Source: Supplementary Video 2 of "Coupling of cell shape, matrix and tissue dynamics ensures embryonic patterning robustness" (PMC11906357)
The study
The authors examine how two cell types, epiblast and primitive endoderm, become arranged in the inner cell mass (ICM) of mouse blastocysts, using live imaging, cell tracking, perturbations and simulations. To avoid the shape changes caused by the blastocyst cavity, they often isolate the ICM by immunosurgery (outer cells are lysed and removed) and culture it in medium.

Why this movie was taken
To make the outlines of single cells visible. The ICM comes from an R26-creER;mTmG embryo briefly treated with 4-hydroxytamoxifen at the 8-cell stage, so that Cre switches a sparse subset of cells from membrane tdTomato (mT, magenta) to membrane GFP (mG, green). The colours mark recombination, not cell fate; there is no fate reporter. Single panel, no drug during filming as far as stated. The clock is h:min, from 00:00 (stage E3.5 + 3 h) to 03:40; 23 frames imply about 10 min per frame, although the general methods say 20 min. Whether frames are projections or single planes is not stated. Scale bar 20 µm.

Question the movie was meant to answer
How do the shapes and positions of individual cells in an isolated ICM behave over time?

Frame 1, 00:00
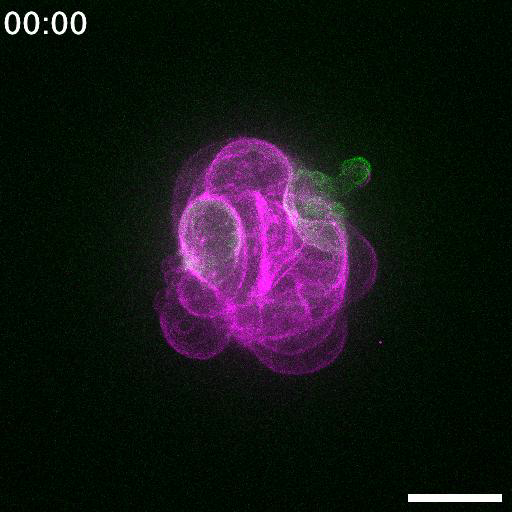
The isolated inner cell mass is a small ball of cells that must sort itself. At about E3.5, epiblast and primitive endoderm precursors are known to lie intermixed; later, primitive endoderm lines the fluid-facing surface and epiblast lies inside. Cortical tension, adhesion, polarity and active migration could all contribute. With the trophectoderm lysed and no cavity, the whole surface of the ball faces medium, so the movie can ask how cells change shape and place without cavity expansion. Sparse mG marks cells descended from those recombined at the 8-cell stage, making their outlines traceable, but it does not report fate.

The aggregate is now about 45–50 µm across and loosely compacted. Surface cells bulge outward as domes, suggesting that their free cortex is tense relative to their contacts, while inner cells are elongated or angular, as expected when neighbours press on them. The strongest mT follows an internal interface, where membranes of adjoining cells add up. One mG-positive cell is a smooth oval at the margin, and its residual mT fits slow turnover of old membrane protein, or overlap with neighbours. Across the cluster, irregular mG membrane leads to a rounded knob about 6 µm wide beyond the surface: possibly a bleb or protrusion, or a remnant of a lysed outer cell.

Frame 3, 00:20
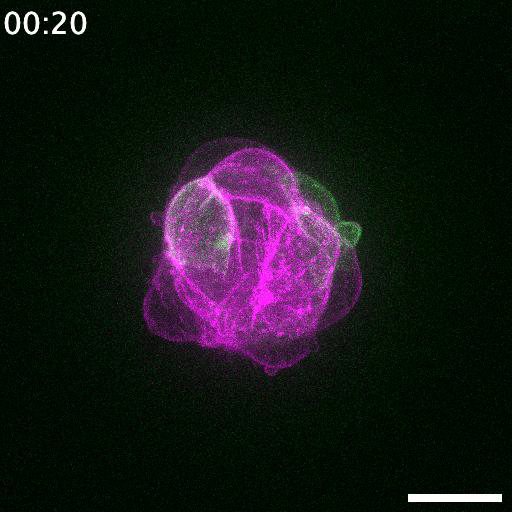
The ICM surface is mechanically active: cells reshape their free cortex within minutes while the aggregate stays about 47 µm across. The mG-positive cell opposite the oval one shows this best. Its outlying knob gives way to a cluster of small lobes by 00:10, and then to a broad, smooth dome with one knob about 5 µm wide. This turnover favours blebs or short protrusions of a living cell over a lysed remnant. In blebs, pressure pushes membrane off the actomyosin cortex, which then regrows and retracts it; single blebs often last only a minute or two, so ten-minute sampling probably misses whole cycles. Small knobs also appear on mT cells, so this activity is not confined to recombined cells.

A rounded mT cell at the margin becomes pointed, then broad and flatter against the ball, perhaps by spreading its contacts. The oval mG cell broadens and loses its smooth lower contour, but keeps its marginal place; slight rotation could contribute. No clear move inward is visible yet.

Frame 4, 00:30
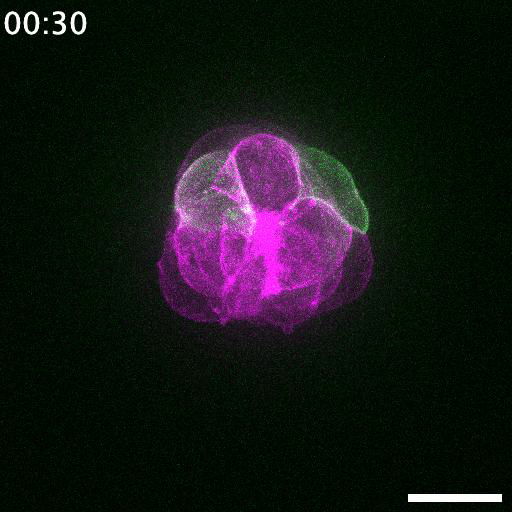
The whole ICM probably rolls as its surface cells keep remodelling. It moves about 5 µm as a unit, and nearly every internal membrane changes its arrangement in one ten-minute step. The mG cell that carried a knob no longer shows it: it presents a smooth, broad dome tapering to a thin edge where it meets its mT neighbours. Retraction by a contracting cortex, followed by spreading along the neighbours, would produce this, but the roll could also have hidden the knob. A smooth, continuous dome still argues against a lysed remnant.

Between the two mG cells, the mT cell at the surface changes from a wide dome to a narrower oval about 14 by 16 µm, its base reaching toward the centre. The other mG cell looks rounder. The ball shortens from about 51 to 46 µm along one axis, while its width stays near 47 µm, as a tilting, slightly elongated cluster would.

The broad, intense central mT probably reflects membranes overlapping in the view rather than new protein in ten minutes. Neither mG cell has clearly moved inside.

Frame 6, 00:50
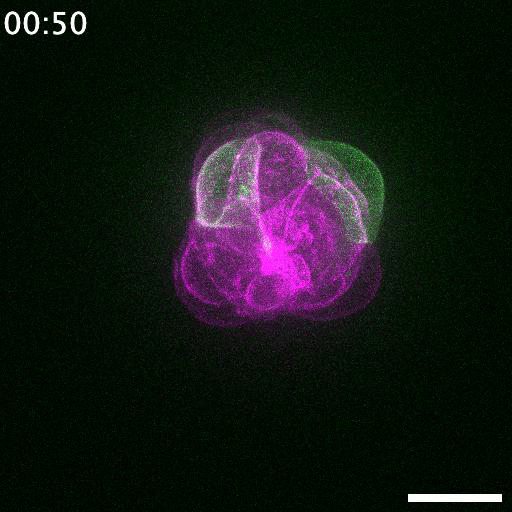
The ICM surface cells are deforming against one another while keeping their neighbours. The mT cell between the two mG regions narrows from about 14 to 10 µm without the ball changing much in size. Beside it, the mG region once seen as an oval becomes a longer outer lobe plus a narrow wedge, whose tip points toward the centre by 00:40 and is sharper by 00:50. This could be one cell extending a process between its neighbours, or two overlapping cells, so the earlier single-oval reading is now uncertain. An mG spot stays in this region, probably an internal membrane pool.

The opposite mG cell loses its thin tapered edge and bulges into a blunt dome. The spreading inferred earlier therefore did not simply continue; higher free-surface tension or tilting could explain it. Small mT knobs seen at 00:30 are gone, consistent with retraction.

Nested outlines suggest overlapping depths, so rotation remains possible. Both mG regions still reach the surface; the wedge is not evidence of internalization.

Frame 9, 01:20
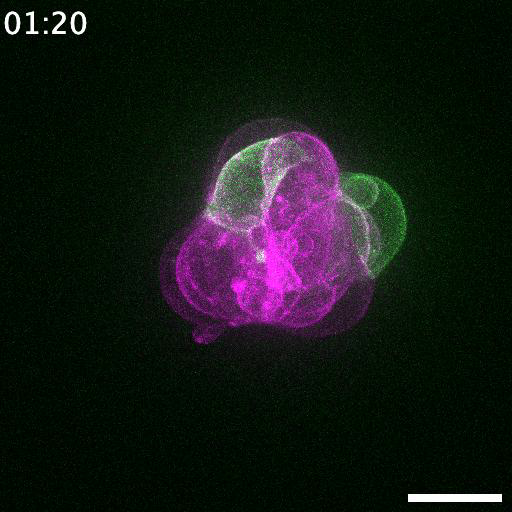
The surface cells round outward and the ICM becomes more lobed, widening from about 46 to 53 µm. Most of the widening comes in one step, between 01:00 and 01:10, when the ball also turns by roughly 12°; part of it is therefore a lobe swinging into profile. The protruding mG cell leans further out, a cleft deepens between it and the neighbouring mT cell, and by 01:20 it carries a round outline about 7–8 µm wide, probably a new bleb seen over the cell body. Free-surface tension or pressure locally outweighing adhesion could contribute to these shapes. An mT knob also emerges at the opposite margin by 01:10 and is still there at 01:20, lasting longer than a typical single bleb.

The other mG cell forms a broader dome, and its inner edge now crosses the adjacent mT cell's full outline, about 16 µm wide. The earlier wedge and narrowing were therefore probably largely overlap in depth. A mixed mG–mT focus persists near the centre, perhaps a narrow inward tip or pooled membrane. Both mG cells remain at the surface.

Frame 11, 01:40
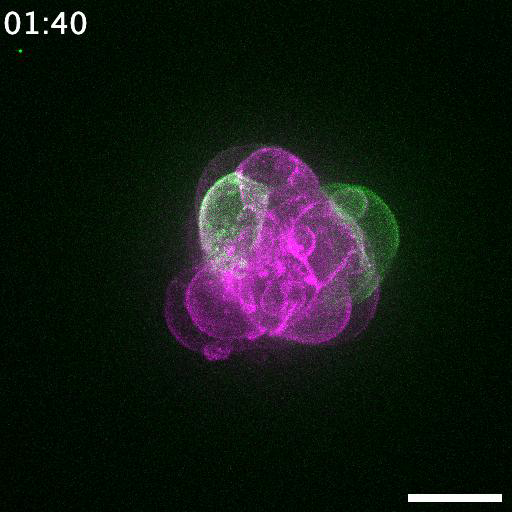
The ICM becomes less lobed, partly because it turns: from 01:20 to 01:40 the cluster narrows from about 53 to 50 µm while rotating roughly 15°. The protruding mG cell leans out less, its cleft with the neighbouring mT cell becomes shallower, and its mG extends further along the ball. Growth of its adhesive contact could pull it flatter, but the turn would also expose more of that face, and the movie does not separate the two.

The other mG cell changes mostly after 01:30, becoming an oval about 14 by 22 µm along the margin. The mixed mG–mT focus, earlier separate, now lies at its inner end; rotation or a drawn-in tip could explain this.

The broad central mT gives way to narrow, straight interfaces meeting at an angle, supporting overlap and suggesting taut contacts. The round outline on the protruding mG cell persists for 20 minutes, so my earlier bleb reading is doubtful; an overlapping fold or internal vesicle is possible. The mT knob, now rounded, has lasted 30 minutes, so it may be a cell fragment. Neither mG cell has left the surface.

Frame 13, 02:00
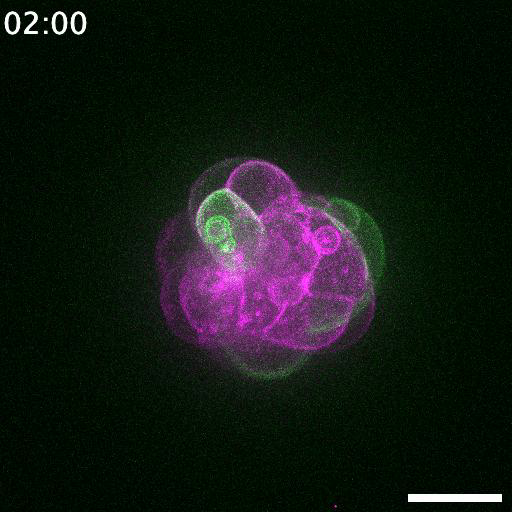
The ICM rounds up in outline, staying about 49 µm across. The protruding mG cell now shows as a thinner cap. Its contact line also sweeps inside the ball's outline toward the base and its round outline narrows and dims, so the cell is probably rolling partly over or behind its neighbours as well as, or instead of, flattening. On the opposite flank, an mG-lined dome about 17 µm wide, barely visible at 01:50, becomes distinct, and an mT dome fills a former notch. Recombination is long past, so this mG cell was probably already present and has bulged or rolled into view, which agrees with a roll.

The other mG cell becomes compact by 01:50. Its scattered mG puncta then give way to a ring about 5.5 µm wide with a smaller one beside it, probably membrane-bound vacuoles formed by vesicle fusion or brought into view. An mT ring at an internal contact also becomes a clear circle enclosing a spot; a vacuole or engulfed fragment is possible. Neither shows fate.

The mT knob shrinks and disappears, so my cell-fragment suggestion is weaker: resorption or rotation could explain it. The tracked mG cells remain superficial.

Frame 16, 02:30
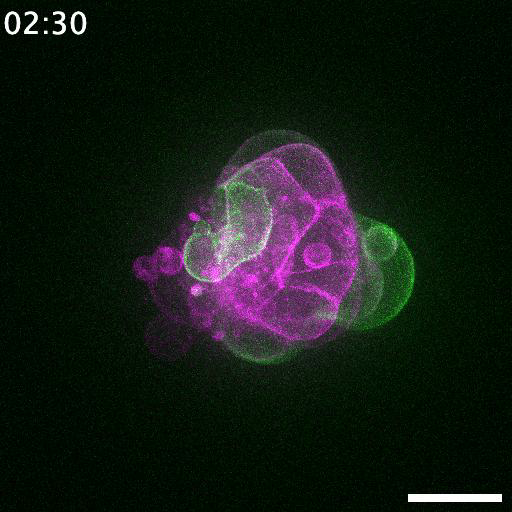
The ICM enters a burst of surface activity, mostly after 02:10, and widens from about 49 to 60 µm, including the small bodies at its margin. The ball also turns by about 20° in these last 20 minutes. The protruding mG cell leaves its cap shape and bulges to about 12 µm beyond its mT neighbours, its round outline clear again; because this comes with the turn, it may have swung back into profile rather than bulged afresh. The other mG cell sprouts several small round lobes, which are gone or rearranged ten minutes later, leaving an angular body against its neighbours and a rounded lobe about 8 µm wide at the margin. Turn alone cannot make such lobes; their turnover fits pressure-driven blebbing, so its rings at 02:00 were probably blebs seen face-on, not vacuoles.

Opposite the protruding cell, two overlapping mT domes give way to small round bodies by 02:20. Vigorous blebbing or a dying, fragmenting cell could explain them, but no death marker is present. One body, about 2 µm wide, carries both mG and mT. It first shows near where the mixed focus lay and reaches the margin by 02:30, so it may be that focus being shed. The mT ring persists within a wedge-shaped cell, favouring an internal compartment. Neither mG cell has internalized.

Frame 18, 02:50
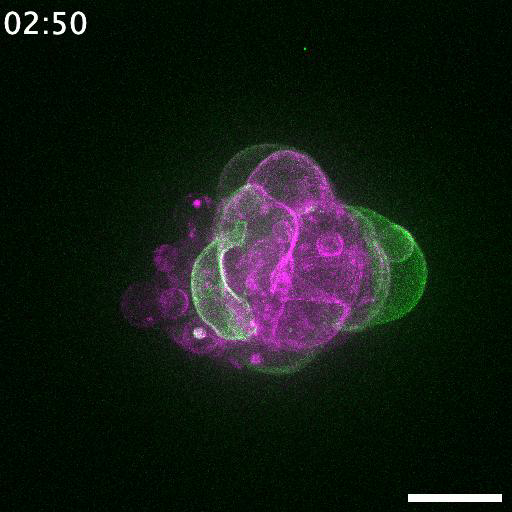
The other mG cell appears to shift its bulk along the ICM surface. Its roughly 8 µm lobe, which I read as a bleb, does not retract: it swells to a dome about 13 by 16 µm at 02:40, while the angular body beside it shrinks to a patch about 5 µm across. A thin spike tips the dome then and is gone by 02:50, when the cell is a crescent about 22 µm long, wrapped around an mT neighbour along a bright mG–mT contact. Cytoplasm probably flowed into the lobe before the cell spread by adhesion, possibly a migratory step. The ball turns only about 10° in the same direction, while the mG bulk swings about 30° around its centre, so in-plane turning does not explain it all; a roll in depth or two overlapping mG cells remain possible.

The uppermost mT cell rounds up between deepening clefts, suggesting free-surface tension. The central contact, straight at 02:40, becomes S-shaped, so it is less taut or seen differently. The mT bodies stay scattered and fine puncta join them, making fragmentation likelier than reversible blebbing. The body carrying both mG and mT now lies outside the crescent cell, so the debris does not come only from an mT cell. The tracked mG cells stay superficial.

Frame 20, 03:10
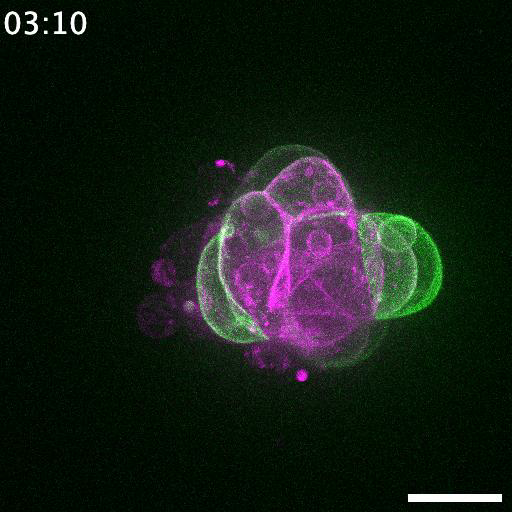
The ICM cells are tightening their contacts: the central mT contact, S-shaped at 02:50, straightens by 03:00. It meets two others in a clear Y, and the uppermost mT cell tapers outward over a flatter base. This suggests renewed contact tension, although tilting could align these membranes with the view.

The crescent mG cell also settles. Its hooked contact smooths into one arc around its mT neighbour, while the angular patch shrinks to a small spot at its upper end, which fits withdrawal of a trailing part after the bulk moved.

The protruding mG cell bulges about 15 µm beyond the mT cells and its rim brightens by about a quarter. Summed mG rises by about 15% while mT does not change. Continued mG accumulation or cells rolling to a better-imaged depth could each explain this; it is not new recombination that can be seen. A nested mG contour spreads outward inside its outline, so two overlapping mG cells are possible. Its 7–8 µm ring, a closed circle by 03:00, favours a vacuole over a transient bleb.

By 03:10 an mG spot beneath the uppermost cell becomes a line about 10 µm long, perhaps a thin process between cells or an mG cell behind them seen edge-on. Internalization remains unproven.

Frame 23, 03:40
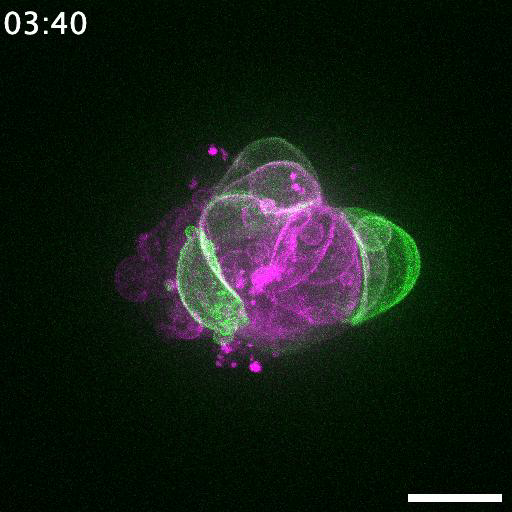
The ICM ends the movie still rearranging, and most of the change comes after 03:30. The crescent mG cell first thickens as its curved contact straightens, with a small mG ring over its body at 03:30. The ring is then gone and small knobs and lobes appear at both ends while the contact bends into an S, so its settling did not last. This fits renewed blebbing at the free surface while the contact holds, with speckled mG at its lower end.

The central Y junction disappears: the uppermost mT cell flattens as its neighbour domes beneath it, and the straight contact gives way to curved membranes around a bright focus. Real neighbour exchange is possible. However, the faint mG dome behind the top rises further as another fades at the base, and the outlying bodies shift unequally, which favours roll or tilt.

The short mG line is now part of a long mG–mT contour, making an mG-bearing contact seen edge-on likelier than a thin process. The protruding cell is now tapered and bulges only about 12 µm, and its ring persists, consistent with a vacuole. Neither tracked mG cell visibly internalized.

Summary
The isolated ICM behaves as a soft, adhesive cell cluster. Cortical tension and internal pressure probably round the free surfaces, while adhesion spreads cells along their neighbours. From 00:00 to 00:50 the outer cells turn over small knobs and domes. The cluster becomes lobed by 01:20, looks rounder by 02:00, then enters a burst of surface activity by 02:30. One mG cell sprouts lobes; between 02:30 and 02:50 its bulk appears to shift into one of them before it becomes a crescent around an mT neighbour. It blebs again at its ends by 03:40. The other mG cell alternates between bulge and cap, staying attached along a broad contact, but these changes come when the ball turns or rolls. Central contacts alternate between straight and curved, suggesting changing tension. From about 02:20, small bodies gather on one flank, mostly mT but at least one carrying mG too, probably from cell fragmentation. Turns of about 10–15° accompany several steps (01:00–01:10, 01:20–01:40, 02:10–02:20), and the whole ball shifts and probably rolls at 00:20–00:30, so not every apparent movement is a rearrangement. Summed mG roughly doubles over the movie while mT changes by less than 15%; mG build-up in recombined cells and roll to better-imaged depths are both possible, and further faintly mG-lined cells become visible.

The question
The movie answers the question partly. It clearly shows that cell shapes are dynamic over ten to thirty minutes without an expanding cavity: compare the lobed and angular mG cell at 02:20, 02:30 and 02:50, and again at 03:30 and 03:40, where small lobes come and go that no rotation could produce. Positions are less clear. Both tracked mG regions remain superficial from 00:00 to 03:40, and the crescent cell's shift at 02:30–02:50, about 30° around the ball against about 10° of in-plane turning, is the best candidate for active movement along the surface. Rolling, overlapping cells and the unstated projection make neighbour exchange uncertain. No inward or outward sorting is demonstrated. In other isolated ICMs, primitive endoderm precursors at the surface bleb more than epiblast precursors (PMC8896887), but without a fate reporter or a perturbation this movie cannot tell how the two types differ or what drives them.

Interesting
First, the crescent mG cell may move by letting a bleb-like lobe enlarge, then withdrawing its rear (02:30–03:10). This could be bleb-driven migration. My confidence is low, because two cells may overlap and because dissociated ICM cells had very little capacity for confined migration in another study (PMC8896887). Faster three-dimensional imaging with F-actin and myosin reporters, plus a fate reporter and myosin or Arp2/3 inhibition, would test it.

Second, ring-like compartments persist in the protruding mG cell (about 7 µm, from 01:20, hard to see near 02:10) and in an mT cell (about 5 µm, from about 01:40). They could be fluid-filled vacuoles, engulfed material or apicosome-like structures, which have been found in a minority of E3.25 embryos (PMC6912163). The study's Video 5 also shows round membrane-lined compartments in a primitive endoderm cell of an intact blastocyst, so they need not be surgery damage. Confidence is moderate that they are internal and low about their contents. Fluid-phase dextran, apical and lysosomal markers, and electron microscopy could separate these possibilities.

Third, the scattered bodies after 02:20 could reflect death of a surface cell, perhaps elimination or stress from surgery or light. Bright fragments also sit at the surface of the isolated ICM in the study's Video 1, so this may be common after isolation. Confidence in fragmentation is moderate, but the cause is unknown. A live caspase reporter and membrane-integrity dye, compared with intact and minimally illuminated embryos, would test this.

